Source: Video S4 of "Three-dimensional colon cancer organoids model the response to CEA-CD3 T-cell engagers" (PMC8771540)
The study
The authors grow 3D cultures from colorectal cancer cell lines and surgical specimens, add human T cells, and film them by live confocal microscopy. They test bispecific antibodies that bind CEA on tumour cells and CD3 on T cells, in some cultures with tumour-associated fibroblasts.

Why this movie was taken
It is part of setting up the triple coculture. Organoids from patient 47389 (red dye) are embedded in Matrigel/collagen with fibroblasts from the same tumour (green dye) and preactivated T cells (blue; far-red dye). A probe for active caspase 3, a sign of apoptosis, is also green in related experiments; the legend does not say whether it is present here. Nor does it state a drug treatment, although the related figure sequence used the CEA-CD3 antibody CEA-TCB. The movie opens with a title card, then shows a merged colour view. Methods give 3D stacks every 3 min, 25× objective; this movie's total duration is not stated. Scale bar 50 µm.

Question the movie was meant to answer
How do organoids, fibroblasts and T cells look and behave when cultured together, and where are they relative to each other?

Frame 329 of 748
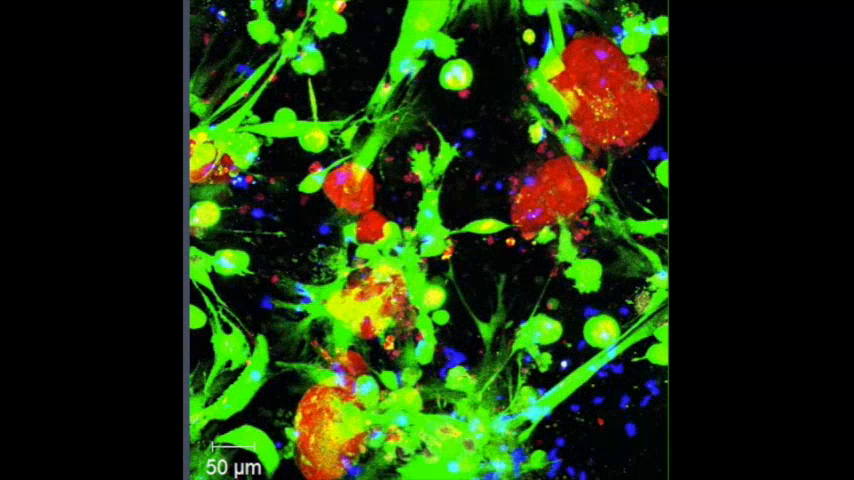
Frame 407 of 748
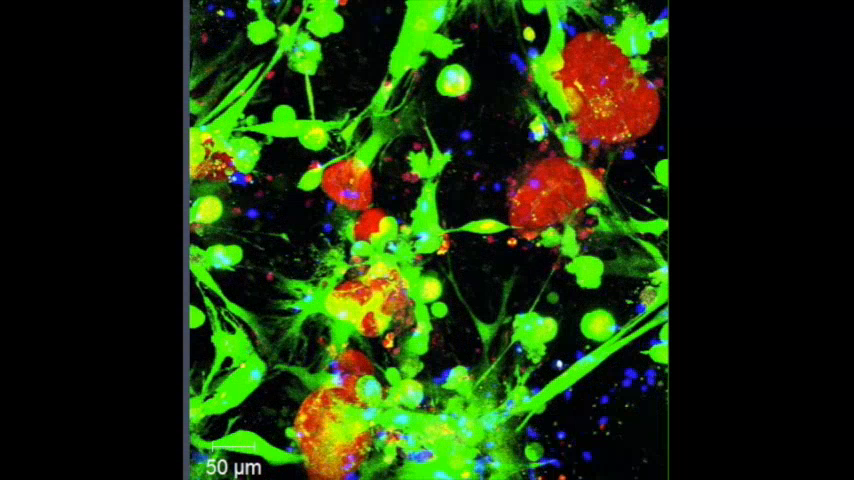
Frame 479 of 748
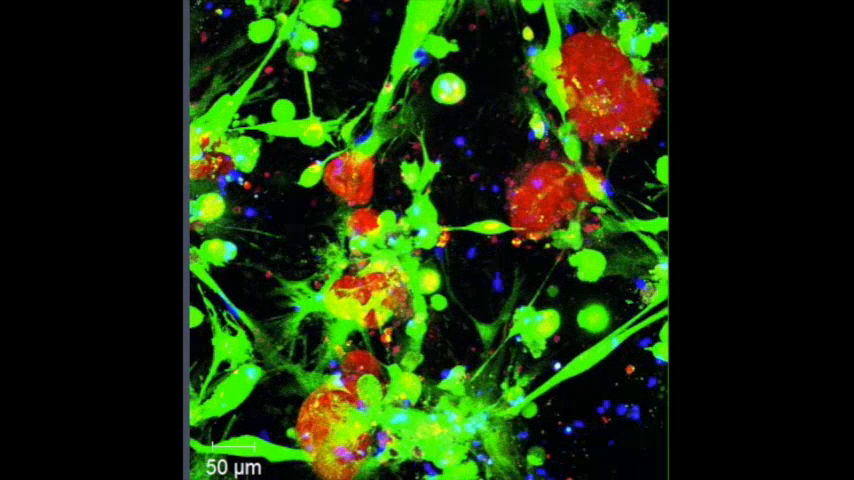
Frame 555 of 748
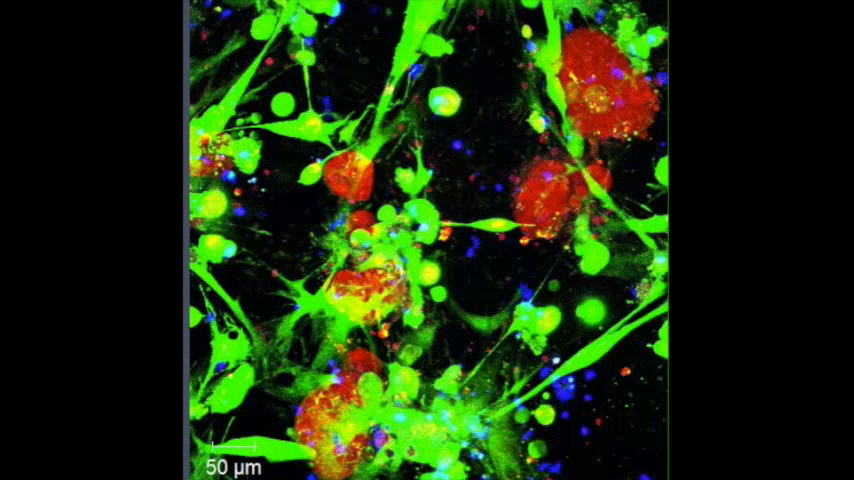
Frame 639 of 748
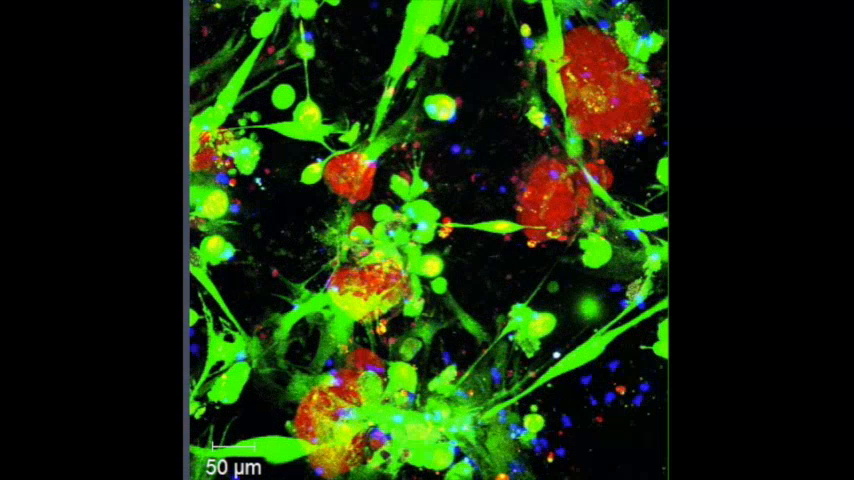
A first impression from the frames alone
Organoid creases into two lobes along a line shared by a fibroblast-channel process and a drawn-out T-cell signal. Seen: the smooth organoid gains a notch, then a crease, and by the last views a thin fibroblast-channel line crosses it while both lobes stay compact. A T-cell-channel spot noted as stationary becomes elongated along the groove. Inference: a fibroblast process may cleave the organoid mechanically and open a track that a T cell can occupy. It could equally follow a boundary the tumour cells had already made. Stroma-driven splitting would expose new tumour surface without killing. The projection cannot show whether either cell is inside.

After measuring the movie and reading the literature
Organoid's shallow notch deepens beside a fibroblast
In one colon-tumour organoid, a shallow dent where a fibroblast touched it deepens late in the film until the organoid looks two-lobed, and one T-cell spot already near that line lengthens along it, but the flattened images cannot show whether the fibroblast cut the organoid or followed an existing seam.

What cannot be tested comes first: the movie is a flattened view, with no depth, no contractility block and no matched fibroblast-free culture. Cause is therefore open, and everything below concerns one organoid and one T-cell spot.

That organoid does change from a broad mass with a shallow dent into a visibly two-lobed body. The change is gradual and visible in separate channels, so it is not a decoding artefact. But it was not smooth to begin with. Beside the fibroblast clump there was already a concavity of 8-9 pixels, about 10 µm, at frames 205-385. The measure then became noisy, dipping to about 5 pixels at 445 and 565-595, before rising steadily to 17 pixels, about 20 µm, by 745. The dips count against a perfectly persistent notch, although the fibroblast partly masks it.

The fibroblast touched the future notch by about frames 280-330. As the notch deepens, a bright ridge extends inward: contrast in the right third of the crease rises from near zero at 585 to 56 at 745. The middle third is weak, and its control line reaches 19. Further left the feature is mostly an edge against haze. A process crossing the whole organoid is not established.

The T-cell spot lengthens to about 15-17 by 4 pixels along the crease at 679-727. It was within a few pixels of the back-projected line from frame 325, though about 7 off at 215, where accumulated error is largest. It did not enter a newly opened track.

I favour, at about 50%, an existing lobe boundary that deepened with fibroblast participation. Lobed or folded 47389 organoids occur at first sight in Fig 5A (1 of 2), Fig 5C (1 of 1) and in S5; one fibroblast-free control has an internal cleft that may be a lumen. Against me, no early seam was detected. Active cleavage and projection shift each stay near 20%. A second organoid shows a lobe beside a fibroblast cable, but the thinning cable may simply uncover it. None of three other movies clearly repeats the event; only one has fibroblasts, and there lobes come together.

The paper uses the movie only to show the coculture works. Contractile fibroblasts are known to fold mammary epithelium and bud intestinal tumour clusters; colon organoids with fibroblasts have been reported to fuse. What is left as new is one example with a T-cell spot along the crease, worth reopening only with the depth stacks.

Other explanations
1. Fibroblast actively cleaves a continuous organoid. For: contact precedes deepening; right-hand ridge grows with the notch; no early seam detected; 1 further organoid changes beside a cable; contractile fibroblasts fold epithelium in print. Against: dent present from the start; ridge convincing in 1 of 3 crease segments; 0 of 1 other fibroblast movies shows it; that further lobe may merely be uncovered. About 20%. Mechanism untested.
2. Projection effect: two lobes or stacked organoids shift or rotate, with process and T cell above or below. For: no red gap along most of the crease, only an edge. Against: the outer outline truly deepens and spots move with the tissue. About 20%.
3. Tumour-intrinsic lobing or death-related shape change, fibroblast passive. For: projected area falls late and green puncta collect at the lower right edge. Against: they do not line the crease. About 10%.
T cell (1 spot): already near the line before the crease was visible, so 'opens a track that a T cell then enters' is not supported; whether the groove reshaped it, or it crawled, cannot be told.
Decoding or display artefact: unlikely, since the change is gradual and appears in separate channels.

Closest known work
PMC10805323 (opened in passages), the nearest: time-lapse cocultures in which fibroblast contact and myosin contractility fold mammary organoids and MCF7-ras cancer spheroids; fibroblasts loop branch necks. Same: fibroblast in the concavity of an epithelial cluster. Differs: mammary, days, proliferation needed, no T cells, causality tested.
PMC10618488 (opened in passages): cancer-associated fibroblasts form contractile rings that deform intestinal cancer-cell clusters and organoids into buds, rings from about 8 h. Differs: encapsulation and budding, no T cell in a groove.
PMC10228738 (opened in passages): colon cancer organoids with fibroblasts reorganise along fibroblast tracks, the matrix contracts and organoids FUSE; opposite outcome.
PMC10141529 and PMC7822883 (titles and openings only): colorectal organoid-fibroblast cultures; not opened.
Left as new: one colorectal example with a T-cell spot lengthening along the crease. Searches found no report of that, but cover titles and abstracts only.

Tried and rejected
First notch and solidity segmentation jumped between two states; replaced by a hue-based outline, which is itself noisy at 415-595. Flow back-projection to look for a hidden early seam found no consistent early ridge; this weighs mildly against a pre-existing boundary, though a maximum projection hides internal seams. Exact duration could not be derived: no timestamps, and nearly every decoded frame differs. The S2 fibroblast-free comparison is confounded by different optics and possibly a single plane. Splitting in the second organoid is not claimed, since its segmented lobe area rises and then falls as the covering cable thins.

